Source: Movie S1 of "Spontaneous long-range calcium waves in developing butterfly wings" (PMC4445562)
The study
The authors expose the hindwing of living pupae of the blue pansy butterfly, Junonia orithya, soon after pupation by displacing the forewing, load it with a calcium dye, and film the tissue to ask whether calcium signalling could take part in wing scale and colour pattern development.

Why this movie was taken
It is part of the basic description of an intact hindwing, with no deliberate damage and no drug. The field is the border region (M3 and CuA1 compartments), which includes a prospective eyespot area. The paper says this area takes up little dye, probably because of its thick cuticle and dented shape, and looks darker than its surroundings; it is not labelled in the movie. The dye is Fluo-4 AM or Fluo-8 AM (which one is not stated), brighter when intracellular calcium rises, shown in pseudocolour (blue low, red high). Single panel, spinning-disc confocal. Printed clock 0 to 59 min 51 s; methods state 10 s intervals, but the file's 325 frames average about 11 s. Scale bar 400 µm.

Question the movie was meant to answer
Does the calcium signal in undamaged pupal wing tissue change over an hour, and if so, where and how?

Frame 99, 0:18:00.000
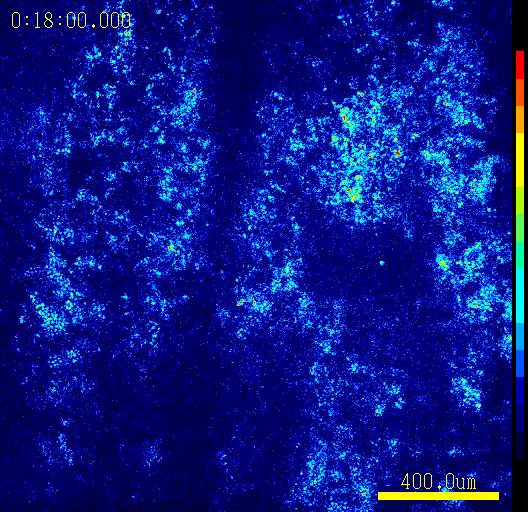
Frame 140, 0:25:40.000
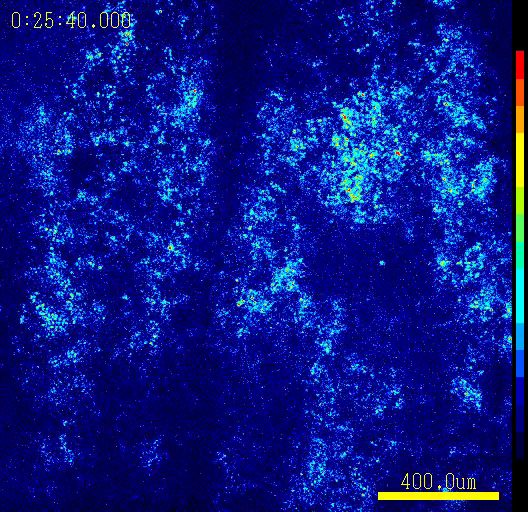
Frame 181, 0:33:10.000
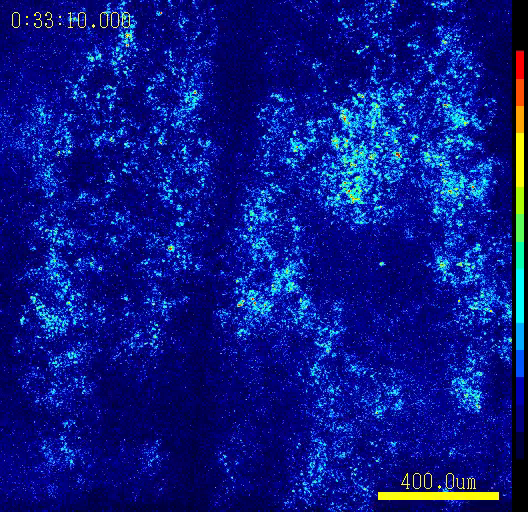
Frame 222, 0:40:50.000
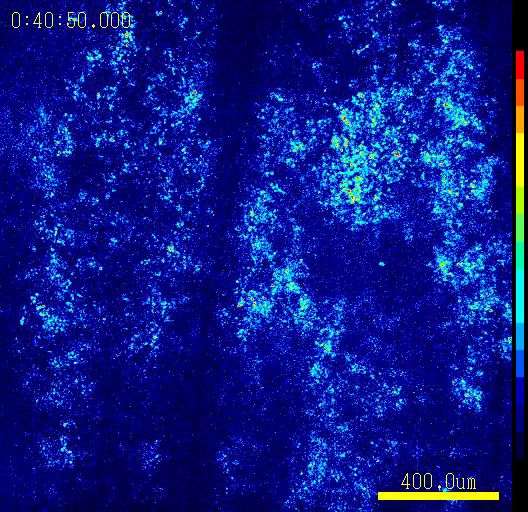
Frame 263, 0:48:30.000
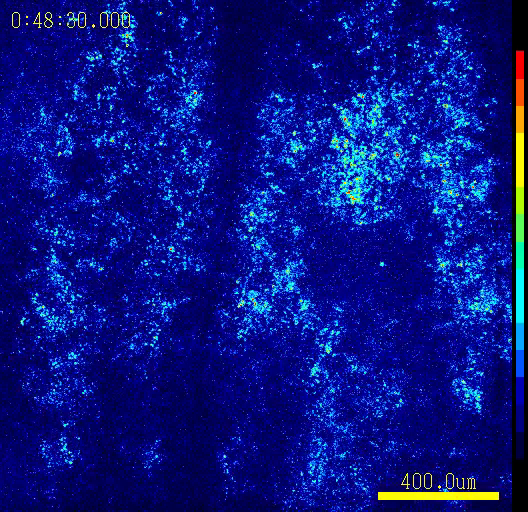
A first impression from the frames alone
The beat interval stays near 6.5 min although the wave's apparent source changes. Seen: timings already noted for rises in or beside the dim area are about 12:40, 19:50, 26:30, 33:40, 40:00, 45:00, 52:20 and 58:05. The intervals are about 5.0 to 7.3 min and average about 6.5 min. The dim area appears to lead at 19:50, 26:30 and 33:40, receives converging fronts near 40:00 and is crossed near 52:20. Inference: one fixed pacemaker need not set the period. A shared recovery time, such as store refilling or channel recovery, could make the sheet ready about every 6 to 7 min, and whichever site is ready first then starts the wave. The next rise came only about 5 min after the converging fronts arrived, which argues against a simple clock reset to a full cycle. The notes describe the rhythm and the changing source, but not that the rhythm outlasts the change.

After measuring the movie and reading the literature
Wave rhythm survives changes in wave source
In one butterfly pupal wing, eight slow calcium waves passed the tissue beside a future eyespot at intervals of 5 to 7.7 minutes even though they began in, or arrived from, different places.

The test that the mechanism needs did not succeed. If local recovery sets the rhythm, waves arriving soon after a beat should fail and later ones enter. Automated ring waves entered in 1 of 9 early and 13 of 15 late arrivals, but random shifts of their times do nearly as well (P=0.13 to 0.20), partly because no beats come closer than 5 min. Slowing SERCA cannot be tried here.

The observation stands. At the bright rim just above the dim, possible eyespot area, 8 of 8 listed beats are present between 12.67 and 58.17 min. Seven intervals run from 5.0 to 7.7 min, mean 6.5, SD 1.0. The first reader merged sites: the 12:40 beat belongs to the tissue above, and most of the dim area is silent from 1 to 20 min. Beats travel and are unsaturated, and drift stays under 3 px. The field average does rise at some beats, but the M3 side is nearly uncorrelated (r=0.10).

The source moves. First rises lie in the upper patch at 12.4, the dim centre at 20 and its lower-left edge at 26.6; fronts converge at 40, and waves come from the right at 52 and upper right at 58. Two separate pixel sets agree within one frame. Several starts can coexist. Intervals ending in the earlier, local beats average 7.2 min (n=3) and the later ones 6.0 (n=4), not detectably different and confounded with time.

A recovery time shared by the whole sheet is not supported: elsewhere tissue re-fires after 3.4 min, while the core rarely does before 5. Random waves with a 3.4 min dead time would seldom be this regular (P=0.014), but those with 4.3 or 5 min often would (P=0.09, 0.33). A slower local recovery therefore suffices, but it is inferred. Coupled oscillators fit nearly as well. Store refilling and channel recovery are untested.

Other wings are mixed. One domain in Movie 2 holds about 5.5 min with some change in direction. In Movie 3 intervals fall from about 9 to 3 min. Constancy is thus claimed only for this region of this wing.

The paper plots these beats (Fig 1g), draws changing sources (Fig 1h) and gives 5-10 min intervals, without joining the two. Drosophila wing discs already show stable frequency, variable origins and a refractory model (PMC5317010). What remains new is the beat-by-beat record beside a butterfly eyespot: a new case of a known kind.

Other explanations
1. Several coupled, near-equal oscillators, earliest leads: about 27%. For: multiple starts at 26 and 58 min. Against: fronts visibly cross at 40 and 52. Not separable with these data.
2. Chance regularity of waves from independent sources, chosen for looking regular: about 13%. For: n=7 intervals, Movie 3 is irregular, only 6 ROIs in the field had enough events and 3 of those had CV 0.16 or below, all near the eyespot domain. Against: P=0.014 with a 3.4 min dead time.
3. One hidden or unfocused pacemaker: about 8%. Against: at 52 min the dim area follows the right side by more than 1 min.
4. Artefact of display, drift, focus or bleaching: about 2%. Against: travelling, locally out of phase, no saturation, small drift, no duplicated frames. A whole-field component exists but the fronts move.

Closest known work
Nearest: PMC5317010 (opened), Drosophila wing disc: repetitive waves, origins partly random (often near the same place within one disc, varying between discs), frequency called a more stable property, explicit refractory model. Left as new: a beat-by-beat record of source and interval in one living butterfly wing, at an eyespot region.
PMC4980486 (opened): wing disc waves at a relatively constant 13.9 min with a mostly repeated pattern; moving source not described in the passages read.
PMC2098868 (opened): retinal model, random initiation with activity-dependent refractoriness.
PMC11856899 (opened): same butterfly, damage-site oscillations at 5-7 min; moving source not described in passages read.
PMC4256014 (abstract only): recruitable and refractory mosaic in retina.

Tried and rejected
Single fixed source: rejected by activation maps. Sheet-wide shared recovery time: not supported. Hand-classified refractory gate, p=0.014: withdrawn, since the automated test and shift null give P=0.13-0.20. Earlier claim that the whole-field trace lacks the beats: wrong, it rises near 13, 28, 40 and 53 min. Source-dependent interval: p=0.23, underpowered, confounded with time. Amplitude restitution: inconclusive. A first detection threshold missed visible Movie 3 beats; a prominence test found them.

